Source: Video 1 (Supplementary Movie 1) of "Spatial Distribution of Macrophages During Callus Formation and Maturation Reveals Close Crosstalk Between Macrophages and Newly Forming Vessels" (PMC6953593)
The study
The authors cut the mouse femur to leave a gap (osteotomy) and follow macrophages, blood vessels and bone-forming cells during healing, by histology and by imaging in living mice.

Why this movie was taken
It is one of four movies from different days after surgery. A thin GRIN lens fixed in the gap allows two-photon imaging in an anaesthetised, heterozygous female CX3CR1:GFP reporter mouse. Green is GFP in CX3CR1-expressing (myeloid) cells; red is Qtracker 655, injected into the blood to show perfused vessels. Single panel, angled maximum projection of a stack (about 18 planes, 4.5–6.5 µm steps), one stack about every minute; the printed clock (h:min:s) runs from 0:00:00 to 0:29:51. Scale bar 100 µm. The supplement gives day 2 after surgery; the main text cites this movie when describing day 3, so the exact day is slightly unsure.

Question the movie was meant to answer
At this early stage, what are the shape, position and behaviour of CX3CR1:GFP cells in the gap, and are perfused vessels present in the field?

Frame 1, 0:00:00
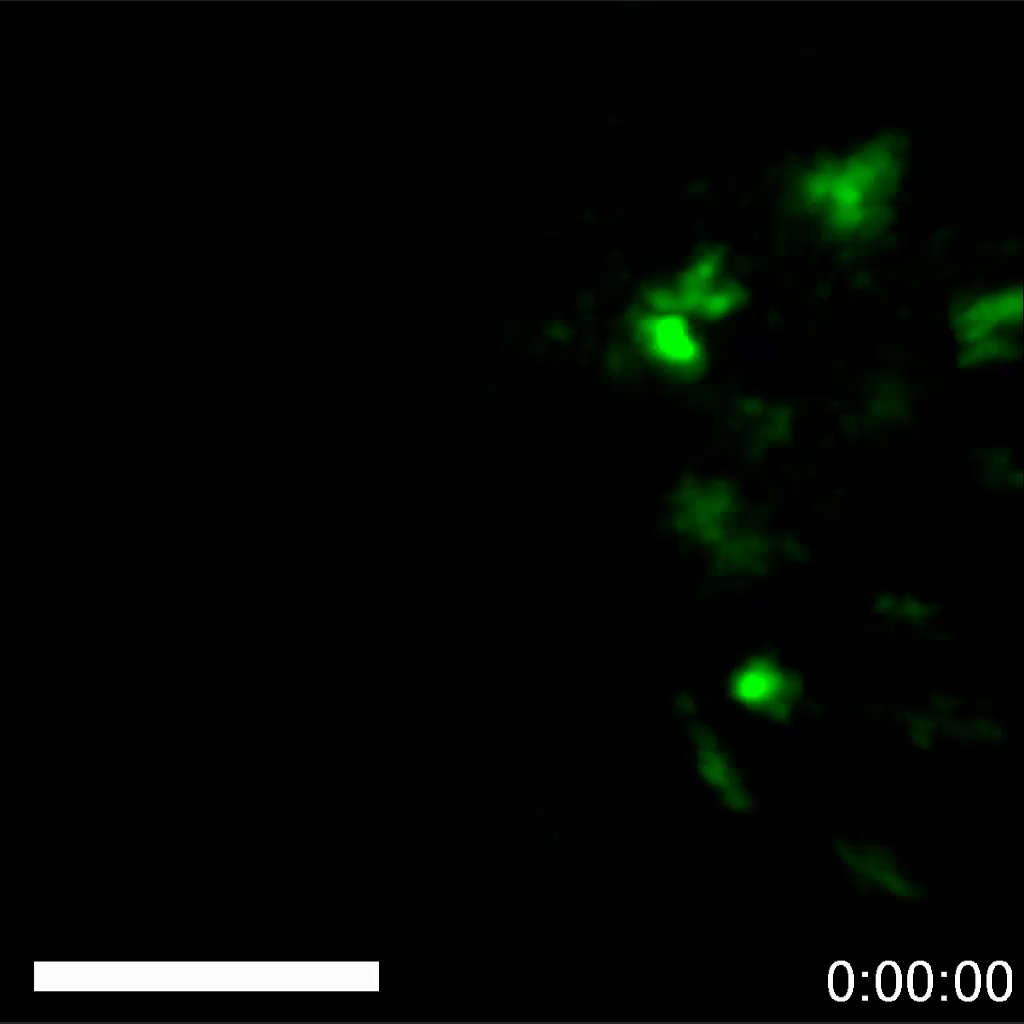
The cut femur has begun healing from a blood-filled gap: at this stage, haematoma fills the defect, the severed marrow vessels no longer supply it, and myeloid cells enter from the surviving marrow and blood. In a similar mouse osteotomy, haematoma formed over the first two days and the first vessel-like structures appeared around day 3 [PMC10777943]. In bone wounds generally, monocytes become macrophages that clear debris and fibrin and release signals that later help draw in vessels and bone-forming cells. GFP here reports activity of the Cx3cr1 locus, which marks monocytes and many macrophages, and also dendritic and NK cells [PMC5735140], without separating them; these heterozygous mice keep one working copy of the receptor. The movie asks whether such cells crawl, probe or stay put, and whether blood yet flows nearby.

At the start, roughly a dozen GFP-positive cells or cell fragments occupy one side of the field, and the other side is almost empty, perhaps because cells have not populated that region or because it is poorly imaged. Two compact, very bright bodies, about 15–20 µm across, sit among larger irregular, lobed cells and a few slender ones about 30 µm long. Rounded and spread forms therefore seem to coexist, but slender bodies tend to point away from the field centre, so depth blur in the angled projection may exaggerate their length. Dimmer cells may express less GFP or lie deeper. No Qtracker-filled vessel is visible, consistent with an unperfused gap, though vessels beyond the imaged depth would be missed. Motility cannot be judged yet.

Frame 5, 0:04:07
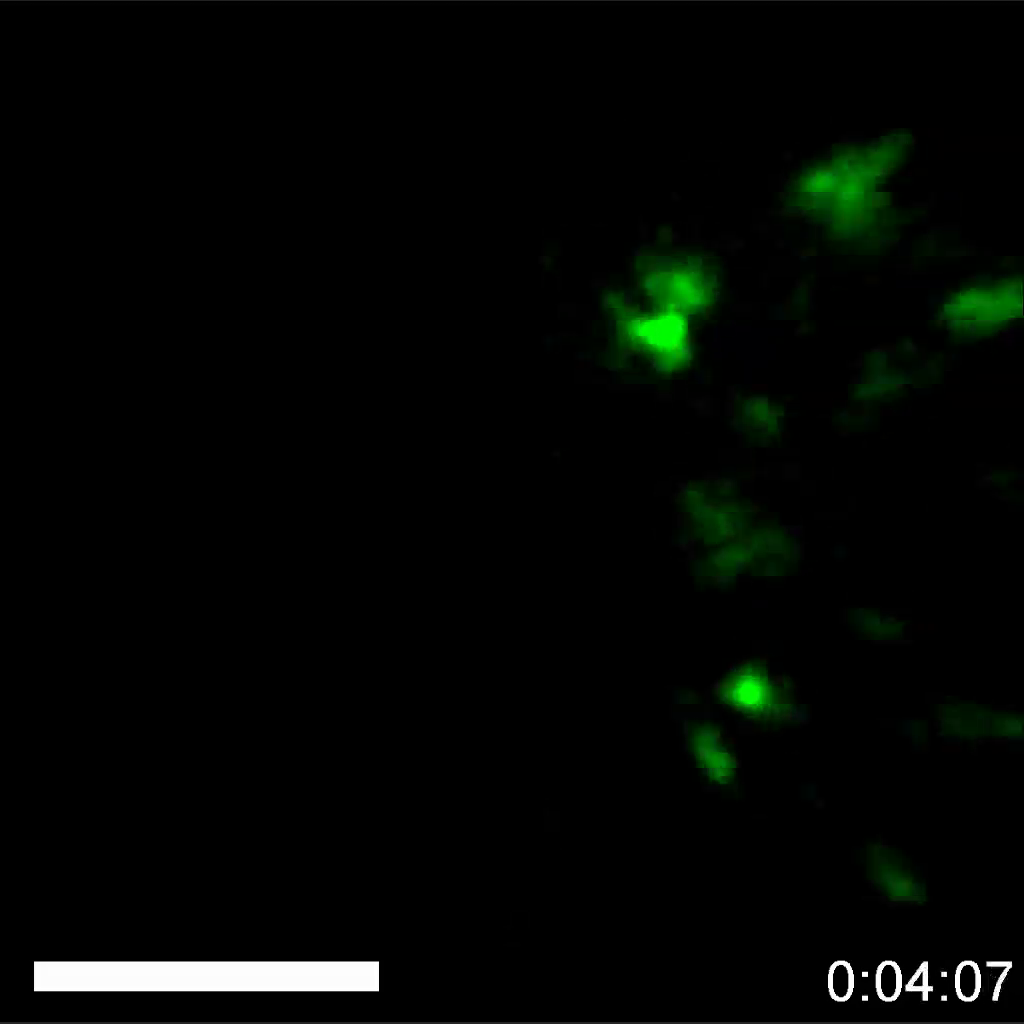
The GFP-positive myeloid cells remodel their outlines while largely holding their ground, more like local probing than migration through the clot. In the close pair, the brightest cell loses its smooth, rounded outline within two minutes and sends a short projection toward the cell-poor region, while its lobed neighbour gathers into a rounder body. Their centres shift only about 3–6 µm in four minutes, and they stay in apparent contact, although a projection cannot prove that they touch. The large cell beyond them keeps its pointed extension, and the forked cell at the edge of the field condenses into one body.

Such reshaping probably reflects actin-driven protrusion and retraction, perhaps as cells sample fibrin or debris; no uptake is visible. The slender cell beside the second bright body shortens, lengthens and shortens again, so I would not call that lasting retraction; tissue movement or a focus shift could contribute. Still no cells enter the empty region, and no Qtracker-filled vessel appears.

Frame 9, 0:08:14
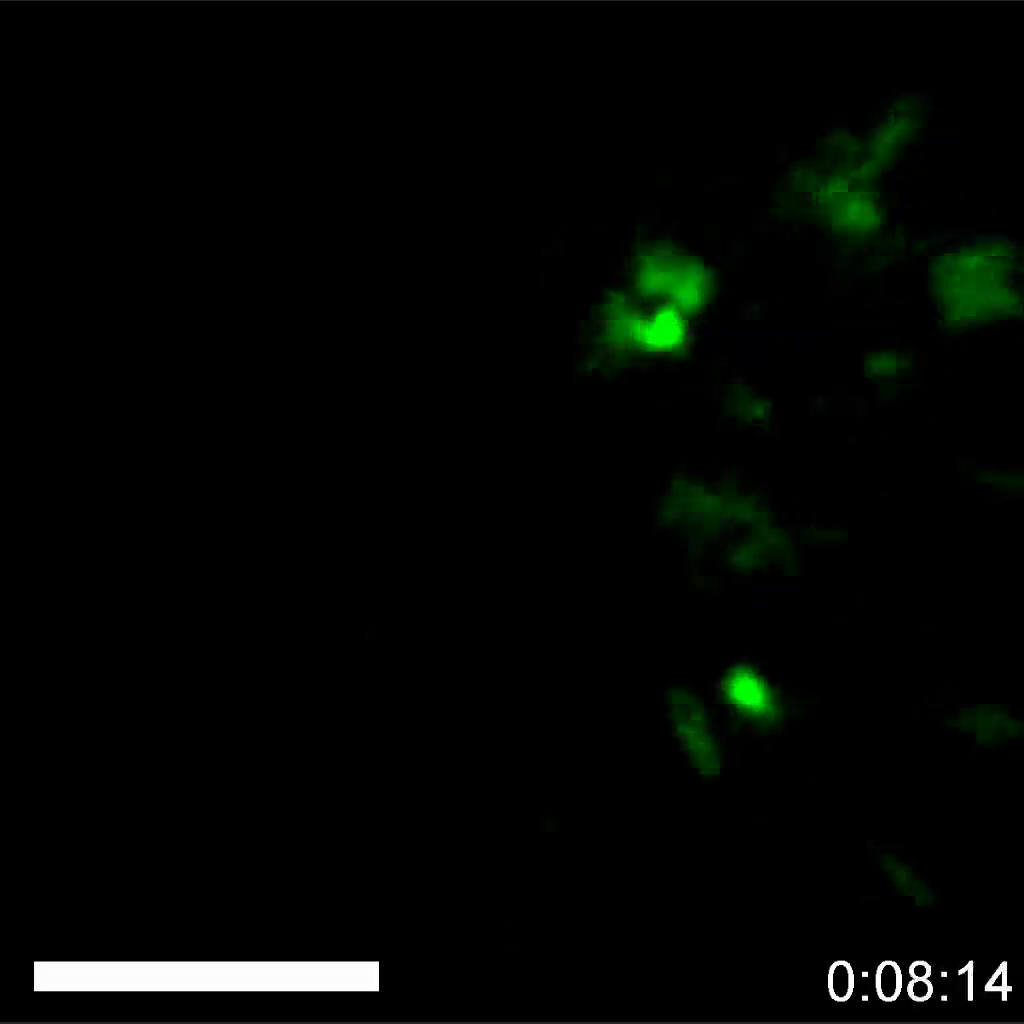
The GFP-positive myeloid cells now make larger protrusions, and some hold them for minutes, while most cell bodies stay within a few micrometres of where they were. The large cell extends and thins its pointed process, whose tip advances about 10 µm in roughly three minutes, while the brightest part of its body shifts toward the opposite end. This looks like directed probing, although a slender second cell sliding out from overlap would look similar, and depth blur along this axis may lengthen the process.

In the close pair, the bright core barely moves as dim processes spread around it. Its neighbour pushes out a lobe for about three minutes, then gathers into a rounder body. The cell at the field edge spreads toward the large cell and keeps its wide shape for at least two minutes, which carries its visible centre about 7 µm that way. It is probably protruding on that side, unless another cell has joined it there.

The slender cell shifts about 8 µm while the adjacent bright body stays put. That argues against whole-tissue drift, so it probably moves on its own. The empty region stays empty, and no Qtracker-filled vessel appears.

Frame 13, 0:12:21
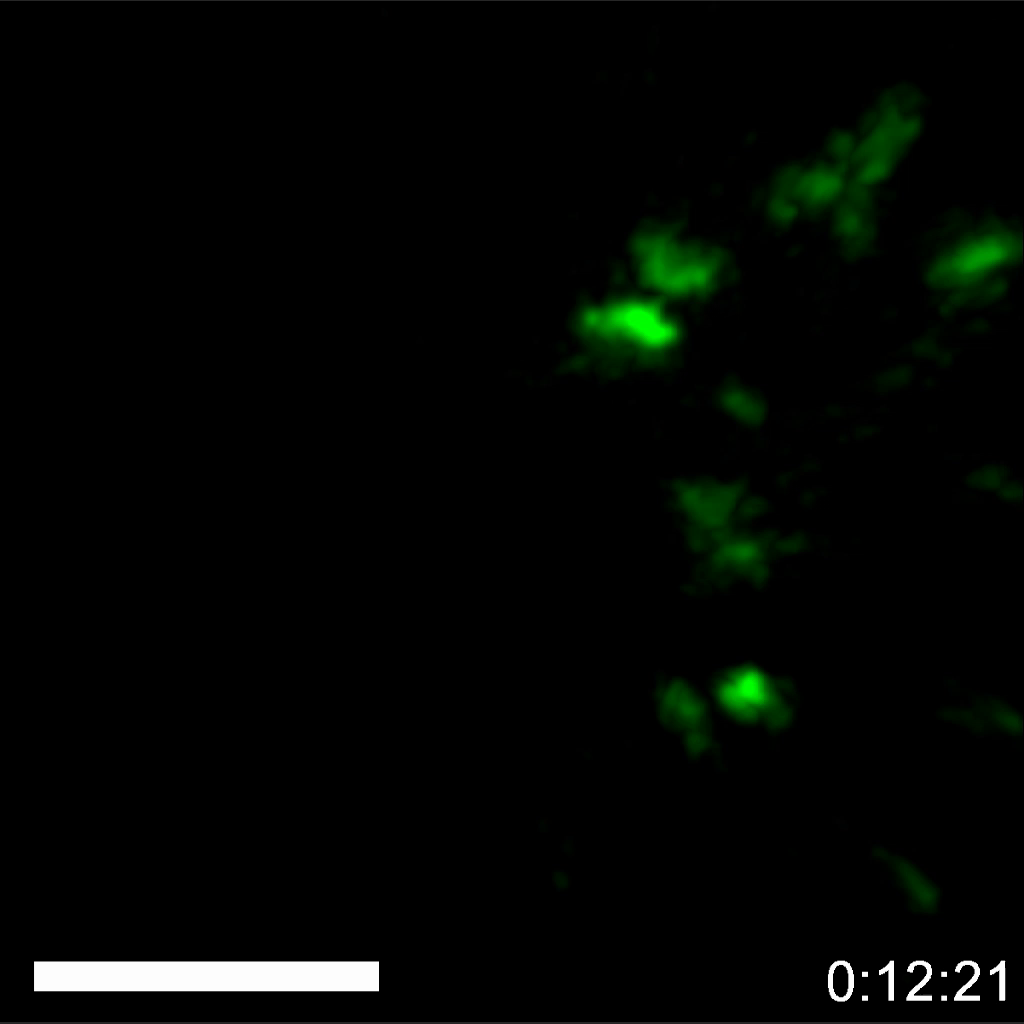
The brightest GFP-positive cell switches from dim probing to spreading its body toward the cell-poor region. Over the last two minutes its bright body lengthens from about 22 to 29 µm, filling the area where dim processes lay. Its rear edge hardly moves, so it is stretching rather than crawling away. Cytoplasm probably flows into a protrusion that has gained adhesion, though rotation could add to the effect. Its neighbour briefly splits into two lobes and regathers, and a dark gap now separates the pair.

The edge cell's wide shape collapses within two minutes into a slender body that stays narrow, and it is the side away from the large cell that withdraws. Its long axis now lies about 13 µm nearer the large cell than it did eight minutes ago. Spreading followed by release of the trailing side has therefore probably moved the whole cell, although turning edge-on, or a second cell taking its place, would look similar. The large cell's pointed process thickens and a dark seam now partly divides it from the rest, strengthening the two-overlapping-cells reading.

The slender cell draws in its far end by about 14 µm over three minutes, so its mass gathers beside the second bright body, then partly re-extends. One small dim cell fades, perhaps leaving the imaged depth. No Qtracker-filled vessel appears.

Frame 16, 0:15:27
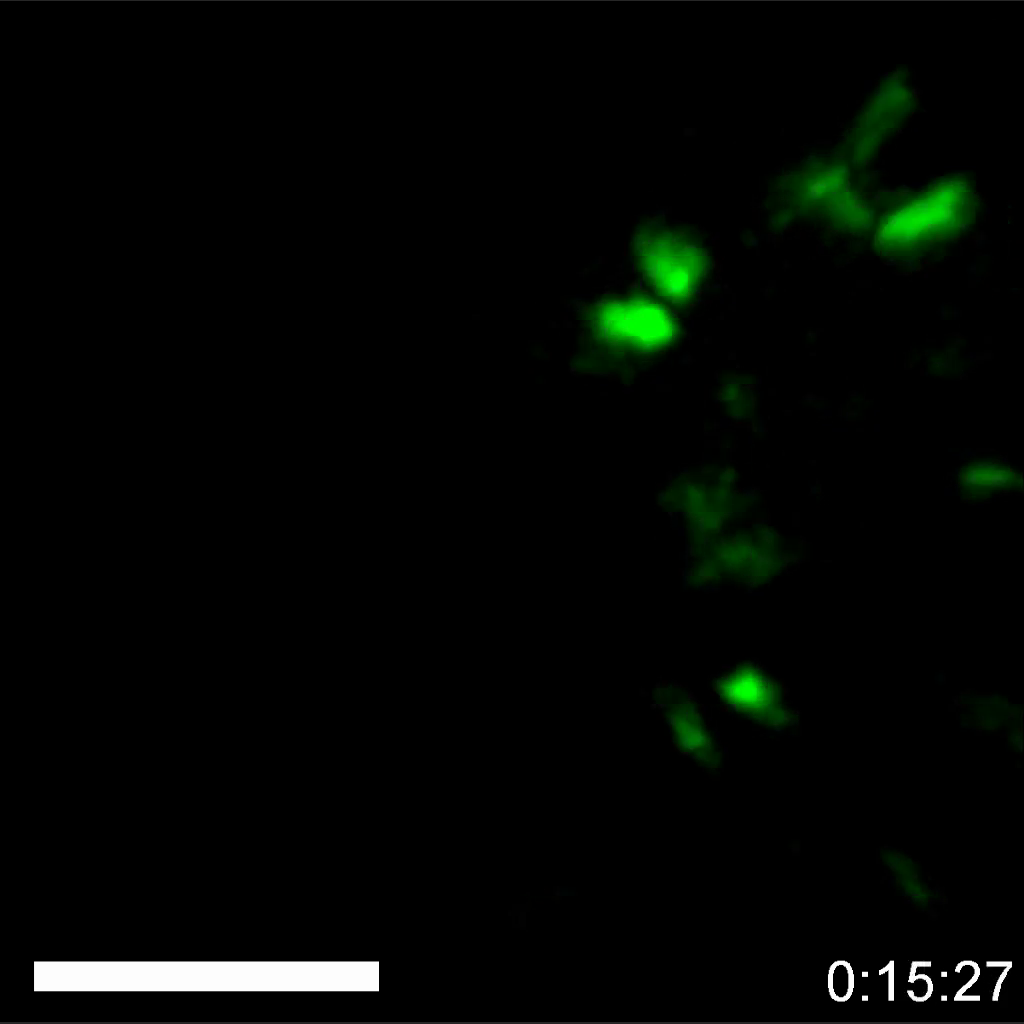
One GFP-positive cell now crawls, the clearest whole-cell migration so far. The edge cell first rounds up within a minute as its visible centre moves about 6 µm toward the large cell, then elongates as its front advances about 15 µm in two minutes and its rear clears the field border. Its stepwise shift of the previous minutes has thus become continuous travel. Its front ends beside the large cell, though contact is unproven. Since neighbouring bodies stay put, tissue drift is unlikely. Roughly 7 µm/min would suit amoeboid, actomyosin-driven movement, perhaps by a monocyte or young macrophage, but GFP cannot settle identity.

In the close pair, the brightest cell draws its stretched band into a thicker oval, so that extension did not become migration. Its neighbour narrows, and its brightest part shifts toward the partner across a thin dark gap. The large cell's "process" is now a slender body almost separate from the rest, further favouring two cells. No cell has entered the empty region, and no Qtracker-filled vessel appears.

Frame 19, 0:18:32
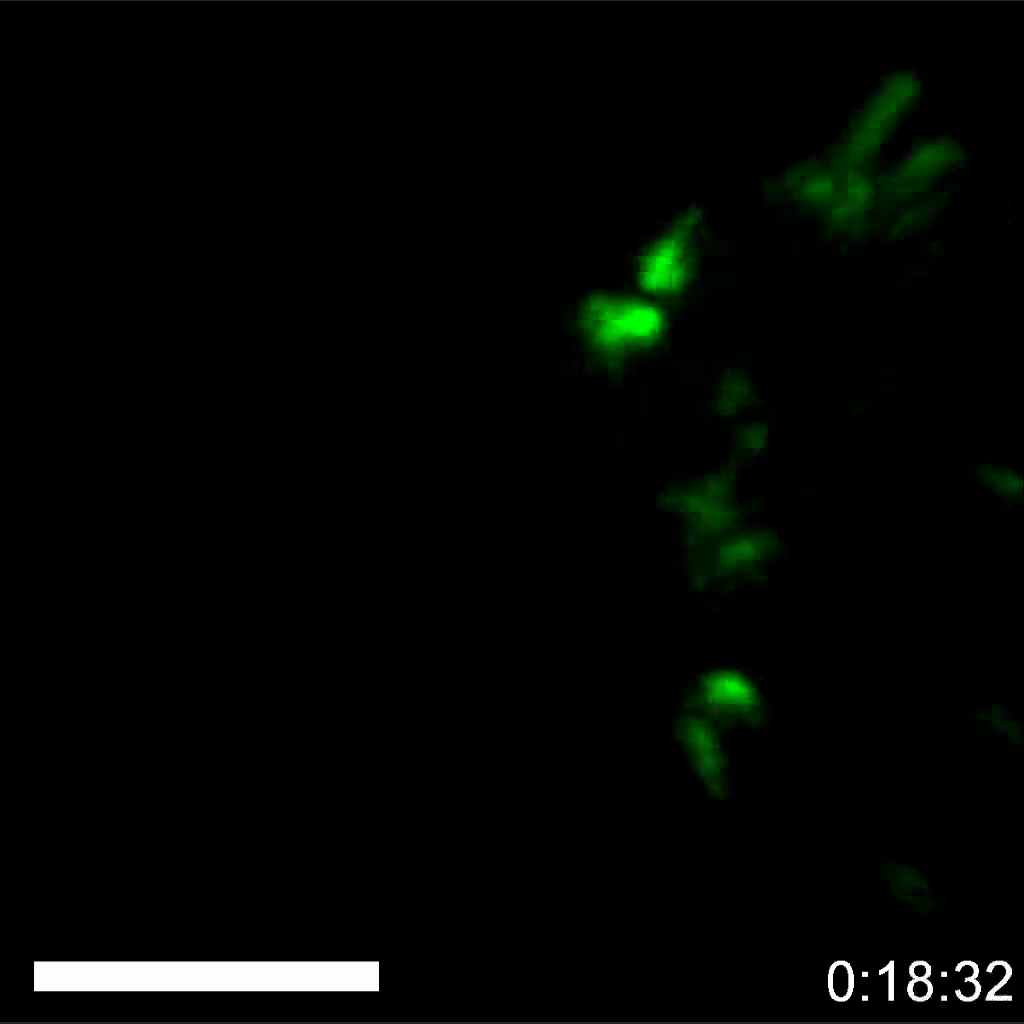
The crawling GFP-positive cell turns rather than stops. Its front no longer advances on the large cell, but its brightest part slides about 15 µm along that cell's flank in three minutes, or roughly 5 µm/min. Meanwhile it broadens, dims strongly and resolves into two faint strands. The nearby close pair stays bright, so the dimming is probably local thinning or movement out of the imaged depth; GFP turnover would be too slow.

In the close pair, the neighbour becomes polarised. It narrows into a teardrop whose wide end stays beside its partner while a tapering tip points away. The tip could be a new protrusion or a trailing tail, because the body hardly travels, and depth blur along the same axis could sharpen the taper. The brightest cell keeps reshaping its dim margin while its bulk edges about 3 µm toward the cell-poor region.

The second bright body arches into a cap and shifts about 6 µm toward the slender cell, which moves a similar distance the other way. These opposed movements rule out simple drift, but contact is unproven.

The large cell's slender part again abuts the rest at its base but keeps a distinct bar shape, so the two-cell reading remains unsettled. The cell-poor region stays empty, with no Qtracker-filled vessel.

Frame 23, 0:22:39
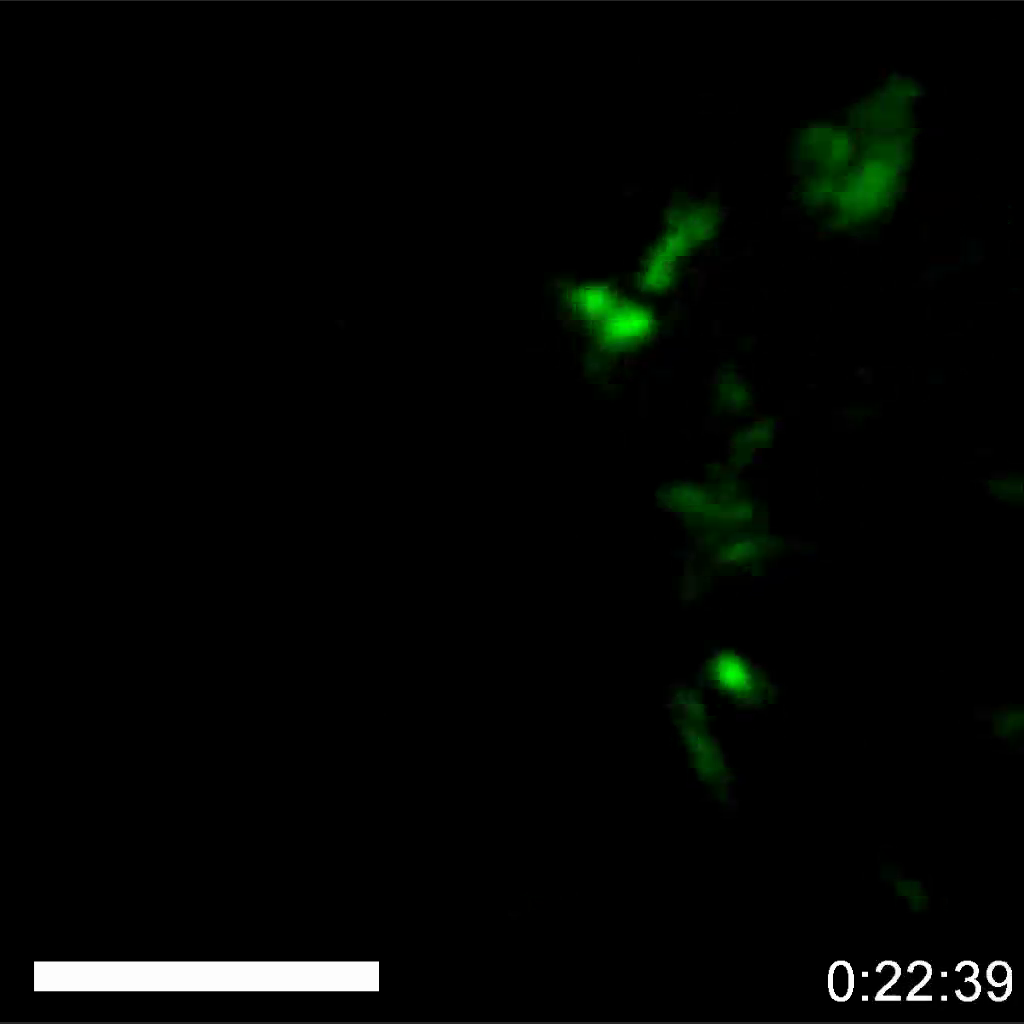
The close pair's GFP-positive cells draw apart. The neighbour shifts its mass about 5 µm away from its partner: its tapering tip fills and widens over three minutes, while the end beside the partner narrows and the brightness evens out along a body about 30 µm long. The tip therefore now looks more like a growing protrusion than a trailing tail, although the near end has not released. The brightest cell creeps about 4 µm the other way, with its rear edge following, and pushes a bright knob toward the cell-poor region that it holds for three minutes. The distance between their centres grows from about 20 to 26 µm. Cytoplasm probably flows into both extensions.

The formerly crawling cell first condenses into a short rod, then disappears as a separate body within a minute, just as the large cell broadens beside it. It probably moved against or over that cell; departure from the imaged depth remains possible. In the last minute the cluster's brightest patch moves about 10 µm along the flank where the crawler vanished, so that cell may still be moving within the overlap. A dark seam persists, but neither fusion nor engulfment can be claimed.

The second bright body retracts its cap into a compact oval as the slender cell thins and lengthens, so their approach was brief. No Qtracker-filled vessel appears.

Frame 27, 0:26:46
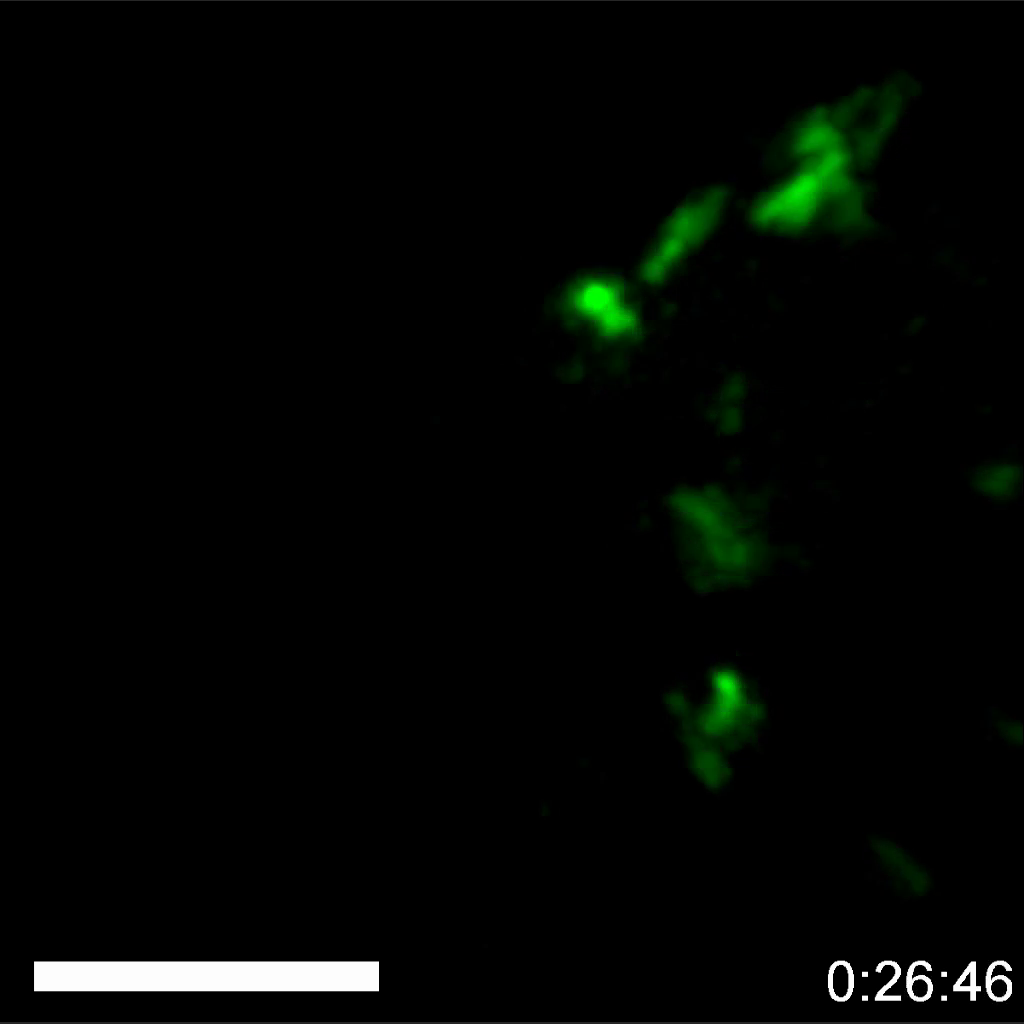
A GFP-positive body within the large cluster condenses and brightens, then advances toward the close pair. Its brightest part travels about 17 µm in three minutes, at 7–8 µm/min for the first two, matching the earlier crawl, and its front gains about 20 µm. It first contracts into a compact spindle, then rounds. In the last minute it mainly stretches into a band rather than bringing its rear forward, and its tip ends about 10 µm from the neighbour. The slender body stays behind, dim and largely separate, which strengthens the overlapping-cells reading. The mover could be the earlier crawler re-emerging, making fusion less likely, but its identity was lost in the overlap.

The brightest cell gathers its mass into the knob while its opposite side retracts about 4 µm, yet its front barely advances. Its neighbour narrows but does not release its near end.

The second bright body extends toward the slender cell again and seems to meet it in the last minute, probably renewed probing. No cell enters the empty region, and no Qtracker-filled vessel appears.

